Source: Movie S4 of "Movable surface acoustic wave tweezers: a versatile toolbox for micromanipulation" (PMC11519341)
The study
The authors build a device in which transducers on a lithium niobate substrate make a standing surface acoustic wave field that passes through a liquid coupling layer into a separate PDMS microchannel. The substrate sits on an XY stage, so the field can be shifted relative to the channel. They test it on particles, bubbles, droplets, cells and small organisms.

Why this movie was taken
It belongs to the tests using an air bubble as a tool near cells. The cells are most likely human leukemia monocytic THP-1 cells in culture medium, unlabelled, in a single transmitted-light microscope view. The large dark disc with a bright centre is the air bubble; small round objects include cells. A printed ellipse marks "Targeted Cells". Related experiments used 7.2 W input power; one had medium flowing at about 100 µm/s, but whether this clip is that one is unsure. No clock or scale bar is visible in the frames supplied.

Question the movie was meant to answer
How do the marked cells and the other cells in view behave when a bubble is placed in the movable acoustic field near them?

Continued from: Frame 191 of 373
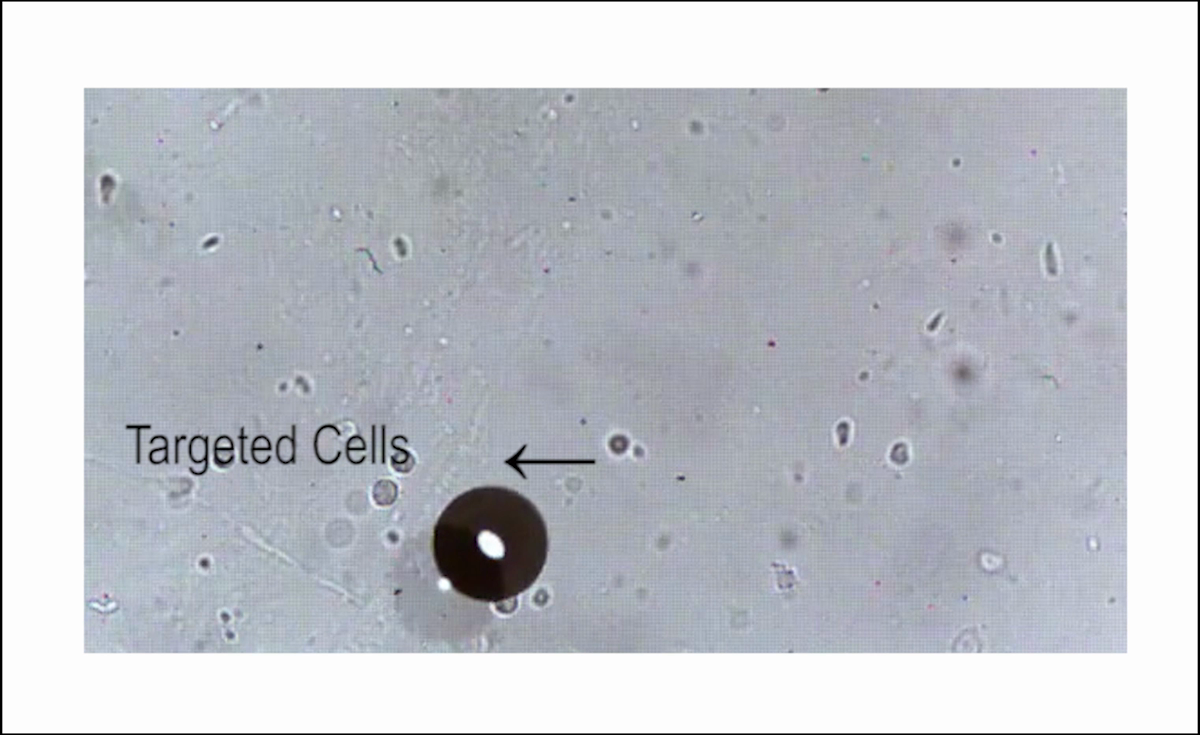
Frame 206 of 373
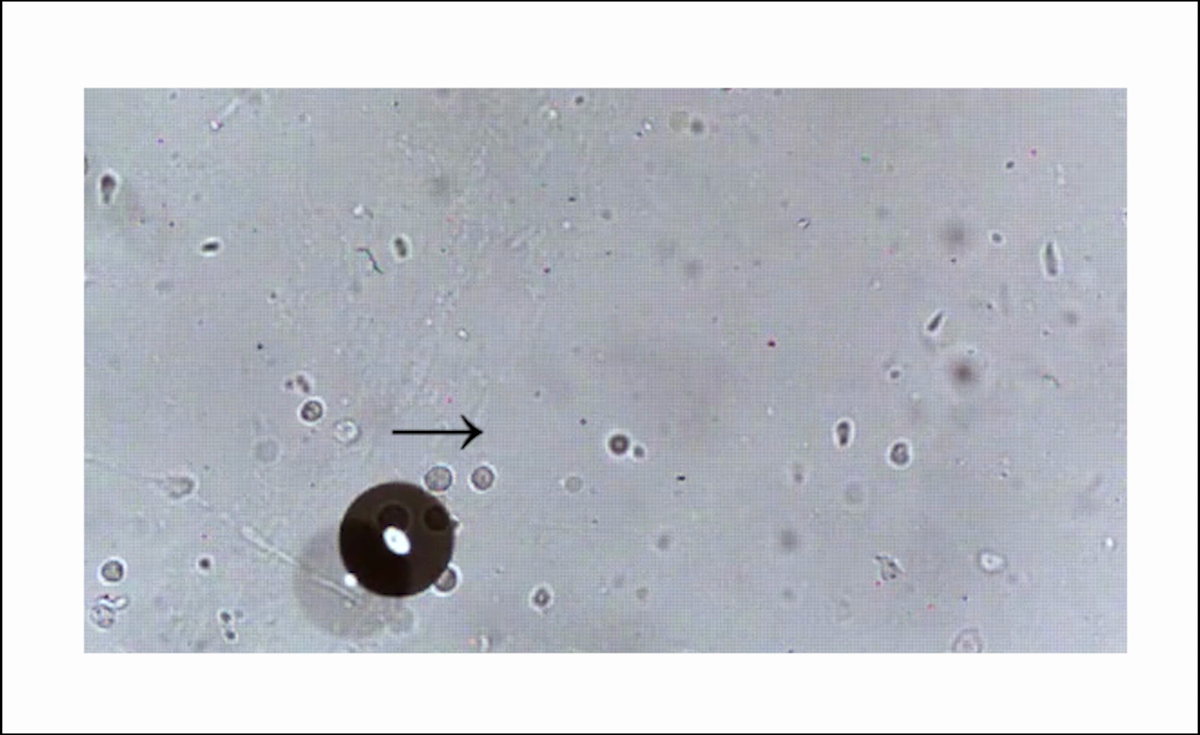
The targeted cells slip around the bubble and are carried downstream past it, so this approach still does not capture them. The bubble drives about 0.8 of its diameter further upstream, then holds still. As it closes in, both cells first move across the channel away from its path, then turn downstream along its flank. After it stops, they go on about one cell diameter downstream, bending back toward its wake, as medium flowing around a held obstacle would carry them; microstreaming may add to this. The gap between the cells widens, further evidence that they did not adhere. The paired discs within the bubble are probably optical images of these two cells, since they share the cells' spacing and motion, so they do not show uptake.

The rim cell is again dragged along, slips to the downstream edge, and stays there despite the drift. Weak acoustic retention, surface contact or sheltered flow could hold it. Upstream, another drifting cell veers away from the bubble's line, consistent with diverted flow.

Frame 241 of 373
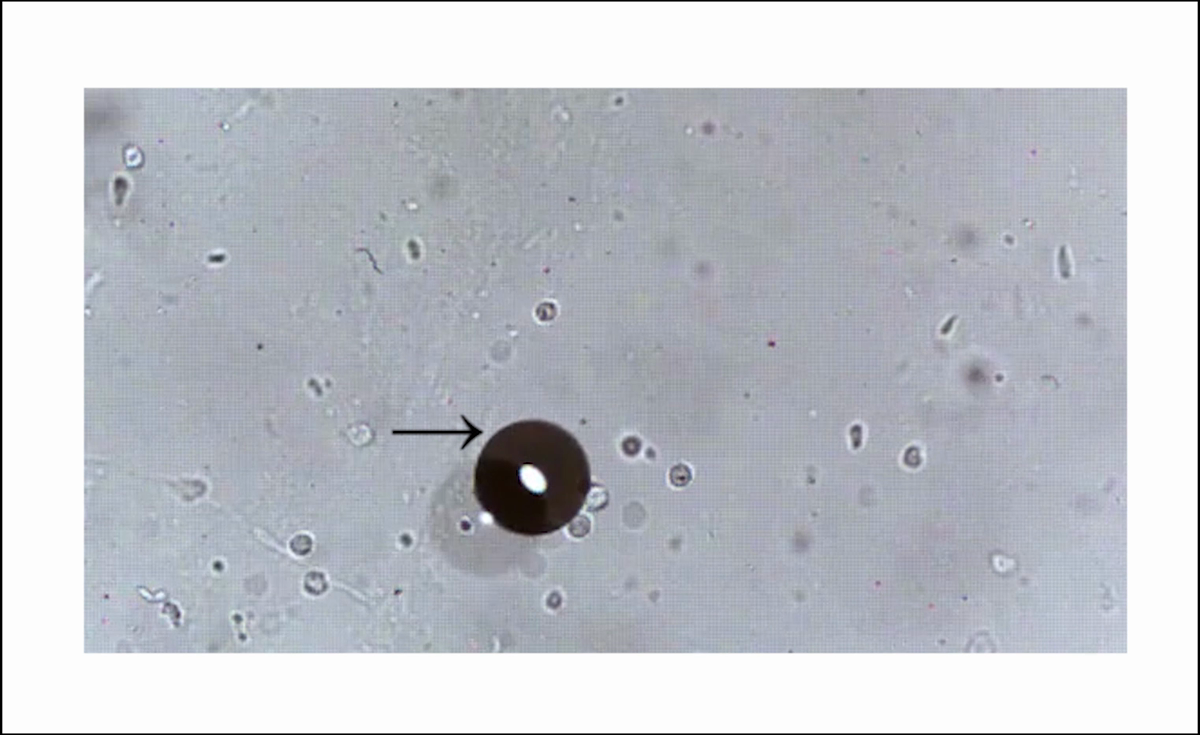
The bubble now appears to capture one of the two targeted cells. While the bubble is held against the drift, the nearer cell slips toward its downstream flank and then stays close. The bubble next moves sideways by just over half its diameter, and the cell turns to follow. The bubble then jumps about one diameter downstream along the arrow, and the cell keeps pace, moving much faster than the free drift. The earlier rim cell is carried too, so both end up at the downstream edge. Short-range attraction to the oscillating gas surface or a trapping microstreaming vortex probably holds them, though pushing ahead of the bubble could contribute to the last step.

The other targeted cell drifts ahead and escapes, although the final jump narrows its gap. A round cell deflected upstream passes more than one bubble diameter away uncaptured, so holding seems short-ranged. Two small bodies exposed behind the bubble stay put, consistent with wall attachment. The carried cells look round, but viability is untested.

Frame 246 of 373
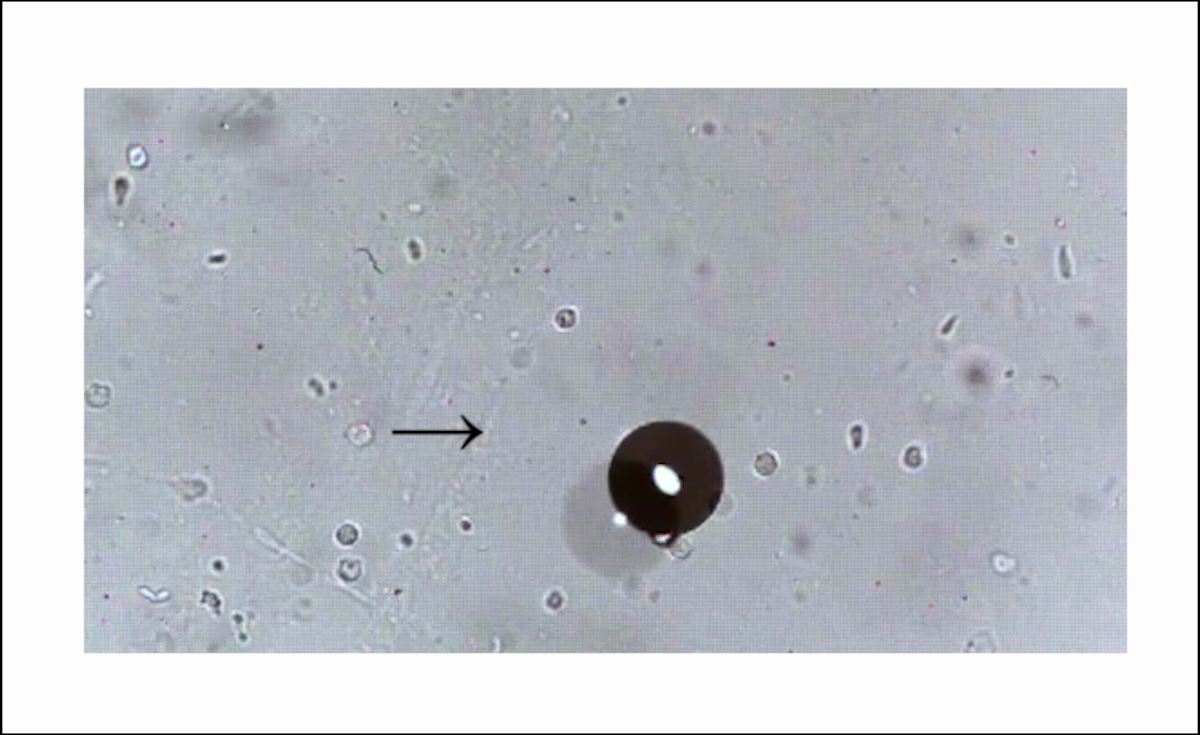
The bubble is pulling its two passenger cells along, but with slip. It travels about 1.2 of its diameters downstream, still outpacing free drift, whereas the cells cover only about half to three-quarters of that. They slide from its leading edge to its side and bunch until their outlines overlap, yet they stay against the rim. Loose retention by microstreaming or short-range attraction would allow such sliding, so my earlier "capture" should not be read as a fixed attachment.

The escaped target cell stays ahead but is driven about 3.5 cell diameters, roughly twice as far as drifting cells well upstream. Its gap to the bubble about halves, so liquid pushed ahead of the bubble is the likeliest cause. A round cell off to the side barely advances as the bubble goes by, then bends toward its wake, as return flow around a moving body would produce. The settled pair ahead stays put until covered, consistent with wall attachment resisting the same push.

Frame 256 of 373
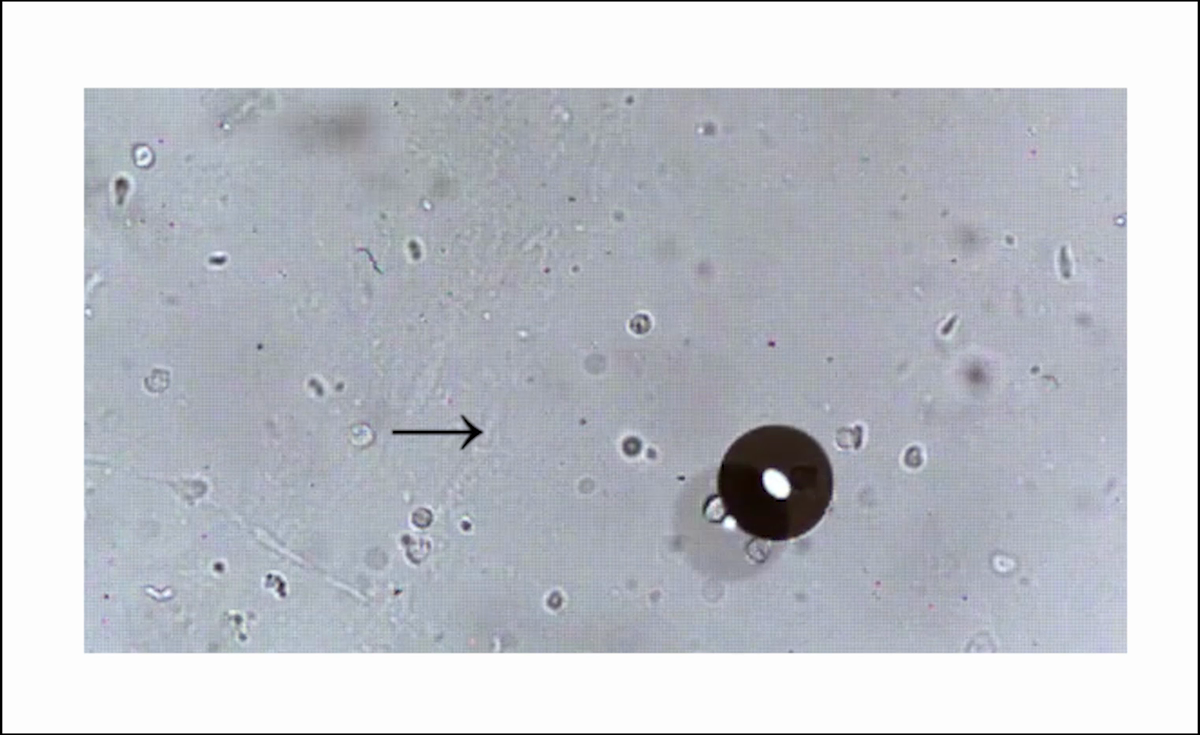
The bubble keeps both passengers at its surface while they slide toward its trailing side. The bubble advances about a quarter of its diameter, creeps more slowly than nearby drift, then jumps half a diameter downstream, as expected of a moved acoustic trap. While it creeps, one passenger hardly advances and slides toward the trailing side, pulling apart from its partner. In the jump both cells move about twice as fast as free drift but lag the bubble; the trailing one, earlier half hidden by the bubble's bulge, comes into view yet still meets the rim, and its partner also remains in contact. Drag past the bubble would move cells around it this way, while short-range attraction or microstreaming keeps them close; their separation argues against adhesion to each other.

The escaped target moves in step with the bubble, slowing as it creeps and darting ahead as it jumps. It is deflected sideways until its outline meets a settled body, which does not budge. This strengthens the case for displaced liquid pushing it; actual contact is uncertain in projection. The flanking cell regains steady drift, so its earlier slowing was local and temporary. The settled pair reappears in place behind the bubble.

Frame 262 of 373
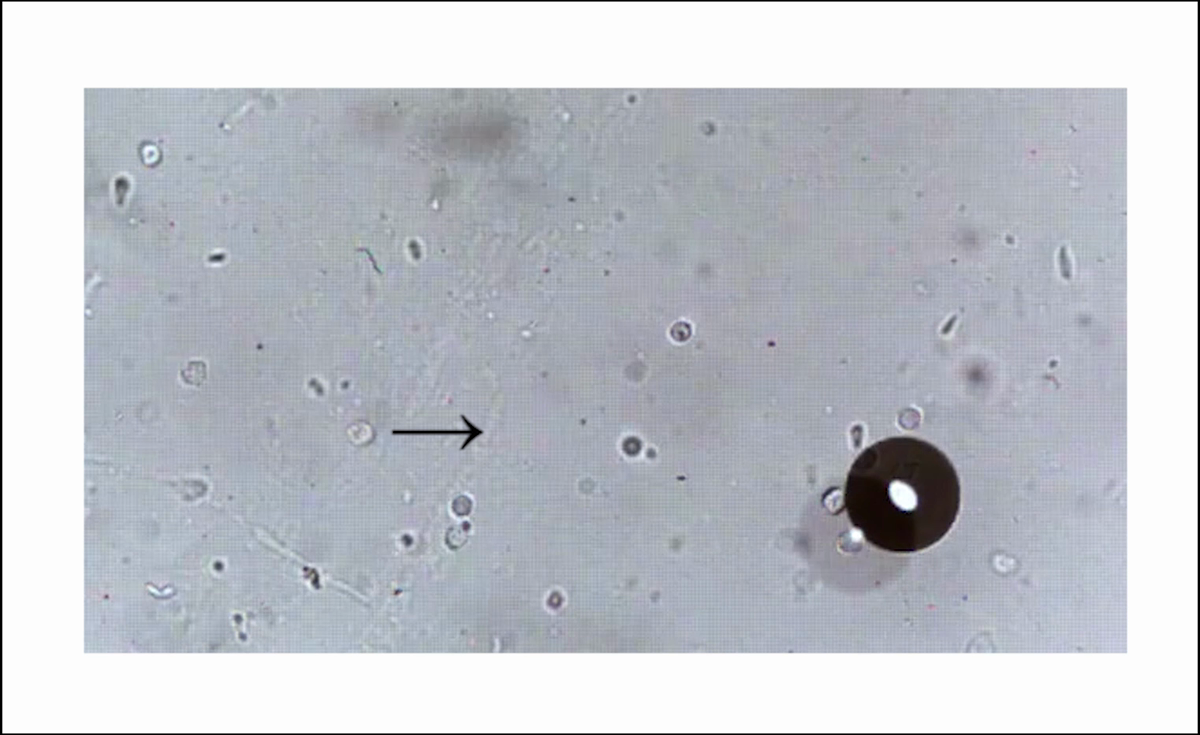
The bubble carries its passengers through another fast move, so they stay in place against drag that should strip them off. It advances about 1.1 of its diameters, nearly stalling midway before a fast jump, while drifting cells well upstream move steadily by only about a third of that. The trailing passenger now matches the bubble almost step for step, fast and slow. Its partner keeps pace during the stall but lags in the jump, sliding along the rim from the flank toward the wake and nearing the first. Short-range attraction to the bubble, or recirculating liquid from microstreaming or its wake, could pull cells along this way; direct attachment of the trailing one is also possible.

The escaped target does not join them. The bubble draws level while this cell moves about half as far, in matching bursts, and is pushed sideways, as displaced liquid would do. It parts from the settled body, so that encounter left no lasting adhesion. That body stays put, as does another until the bubble covers it.

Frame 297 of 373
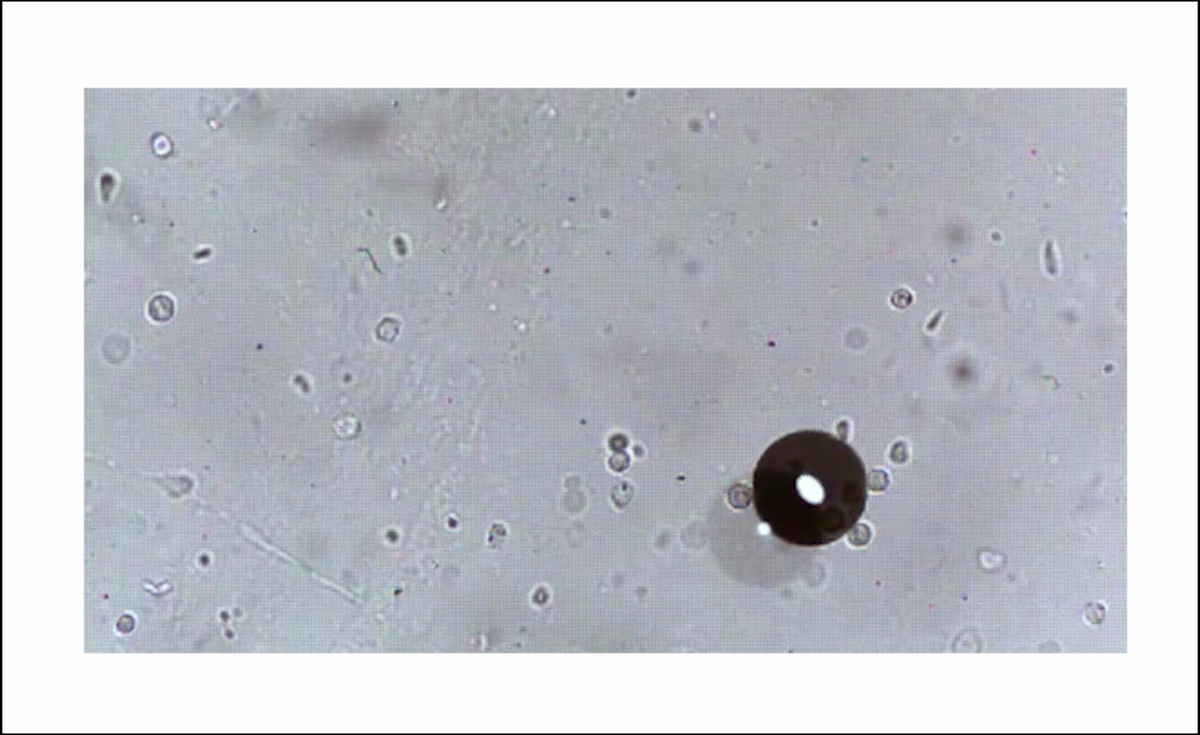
The bubble now holds cells through a full reversal, the best evidence yet for short-range retention. It advances about 0.4 of its diameter, pauses, then travels about 1.2 diameters upstream, pausing briefly before a faster run. One passenger stays at the same rim position throughout, first trailing and later leading, so neither wake drag nor pushing alone explains its carriage. Secondary acoustic attraction, microstreaming or direct attachment could. The other slides around the rim to the downstream side, suggesting weaker hold.

The escaped target, which I said had not joined them, now meets the rim and is drawn upstream about three to four cell diameters, though it lags as it slips around the edge. Meanwhile, a cell more than one bubble diameter away continues downstream with only a slight bend, so the effect is local.

Wall-attached bodies stay put, one reappearing as the bubble retreats. Upstream, two drifting cells approach another settled body until one outline meets it; flow could cause this, and adhesion is untested.

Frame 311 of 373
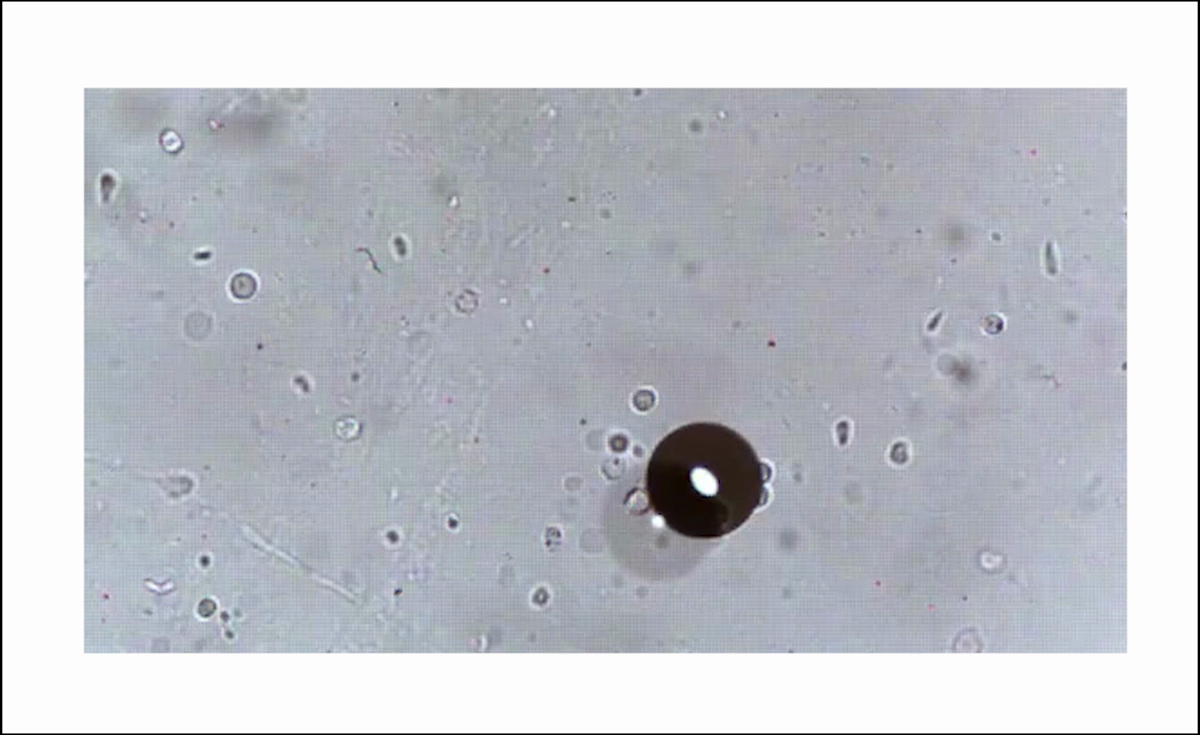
The bubble's retention now carries three cells together upstream, extending the evidence for short-range holding. The bubble makes a quick start, then slows, covering about 0.9 of its diameter while free cells elsewhere drift downstream by roughly three cell diameters. The leading passenger keeps pace with only a slight slip. The two trailing cells also come along; one slides around the rim until they touch, and both become partly hidden by the bubble's bulge. Streaming, wake flow or secondary acoustic attraction could gather them there, but their contact does not establish adhesion.

The two drifting cells ahead are pushed aside instead. One crosses the settled body and moves over two cell diameters across the channel; its neighbour shifts about one diameter the same way and makes no downstream progress. Displaced liquid probably does this, with streaming possibly contributing. The settled body stays put, so the earlier meeting was passing contact at most, or overlap at different depths. A cell far downstream similarly passes another settled body without stopping.

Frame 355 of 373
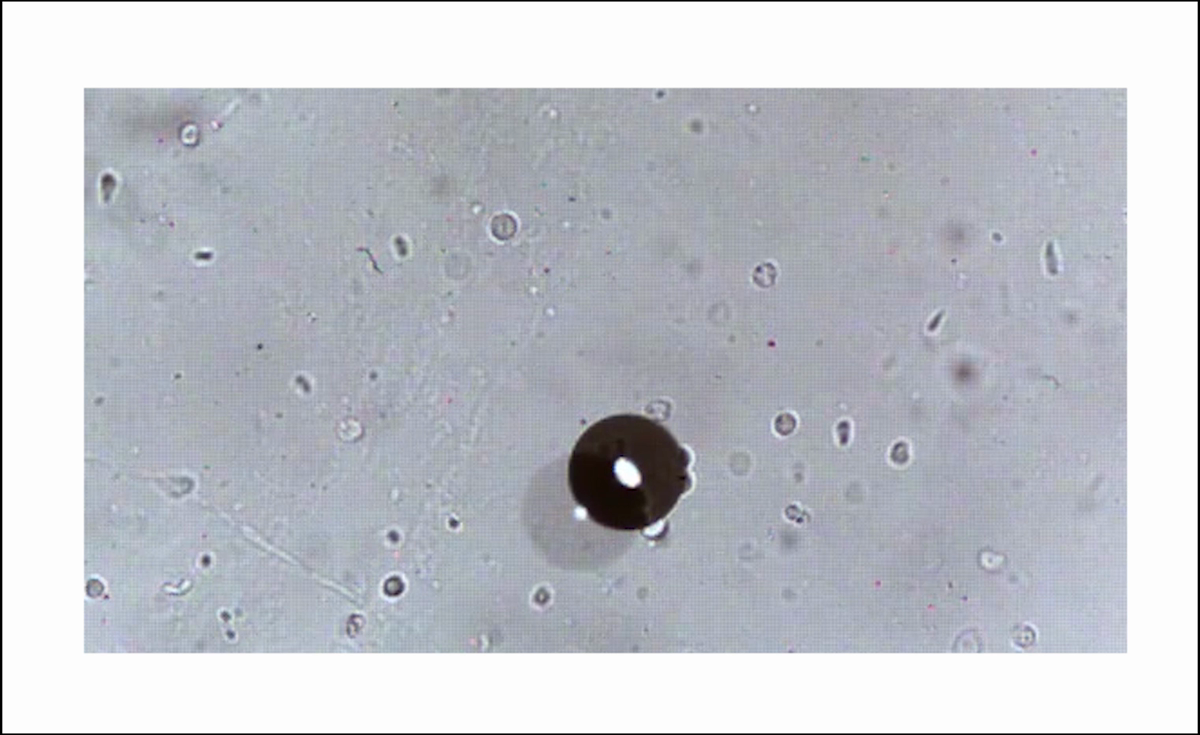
The bubble now acts as a held obstacle: the flow divides around it while some cells linger at its surface. It travels about 0.7 of its diameter upstream, then stays still against the drift. The two trailing passengers keep their downstream rim positions throughout, so their hold survives both motion and rest. The leading one slips around the flank during the drive and keeps creeping downstream afterward, far slower than free cells, so its retention is loose.

Of the two cells pushed aside earlier, one slides by about half a cell diameter from the surface and escapes downstream, so coming close does not ensure capture. The other is first driven upstream, then slides slowly along the opposite flank. That contrast suggests that the pull falls off within a fraction of a cell's width. An irregular body swings around the remaining side and bends back behind the bubble, as diverted medium would carry it; microstreaming may contribute. Cells farther off pass almost straight.

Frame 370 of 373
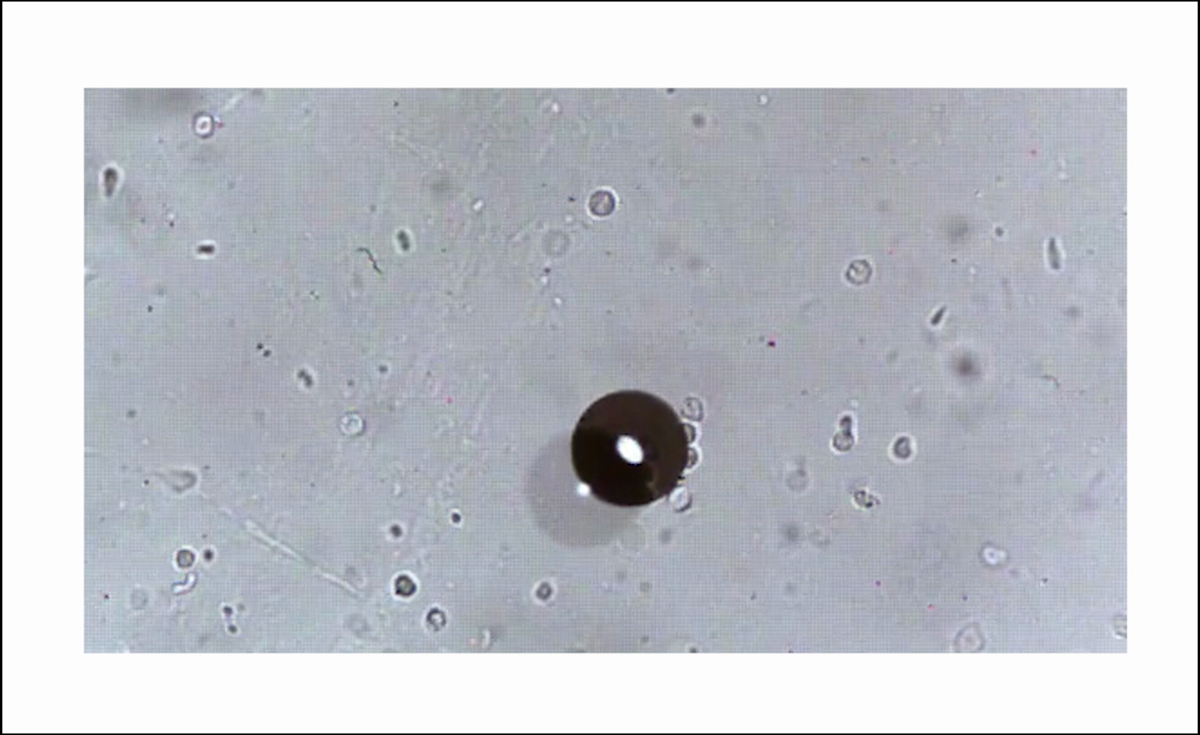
The held bubble's downstream side is becoming a collecting zone, where four cells now line the rim. The bubble stays still at first, then creeps about 0.2 of its diameter across the channel; settled bodies shift far less. Two cells already at the downstream edge hold their place. The cells on opposite flanks slide around toward them, travelling about a quarter to a third as far as free cells, which drift almost one bubble diameter. Flow would sweep them along the surface, while short-range acoustic attraction, microstreaming or wake shelter keeps them close. The row shows gathering, not adhesion.

Farther downstream, a round cell and an irregular body converge from opposite sides at reduced speed, as expected where divided flow rejoins behind an obstacle. The cell overlaps a settled body, which stays put. Away from the bubble, a cell that had drifted in and almost stopped moves on by half its diameter once another passes close by, so a pause alone does not mark a cell as anchored; it may have been slowed in liquid next to a wall.

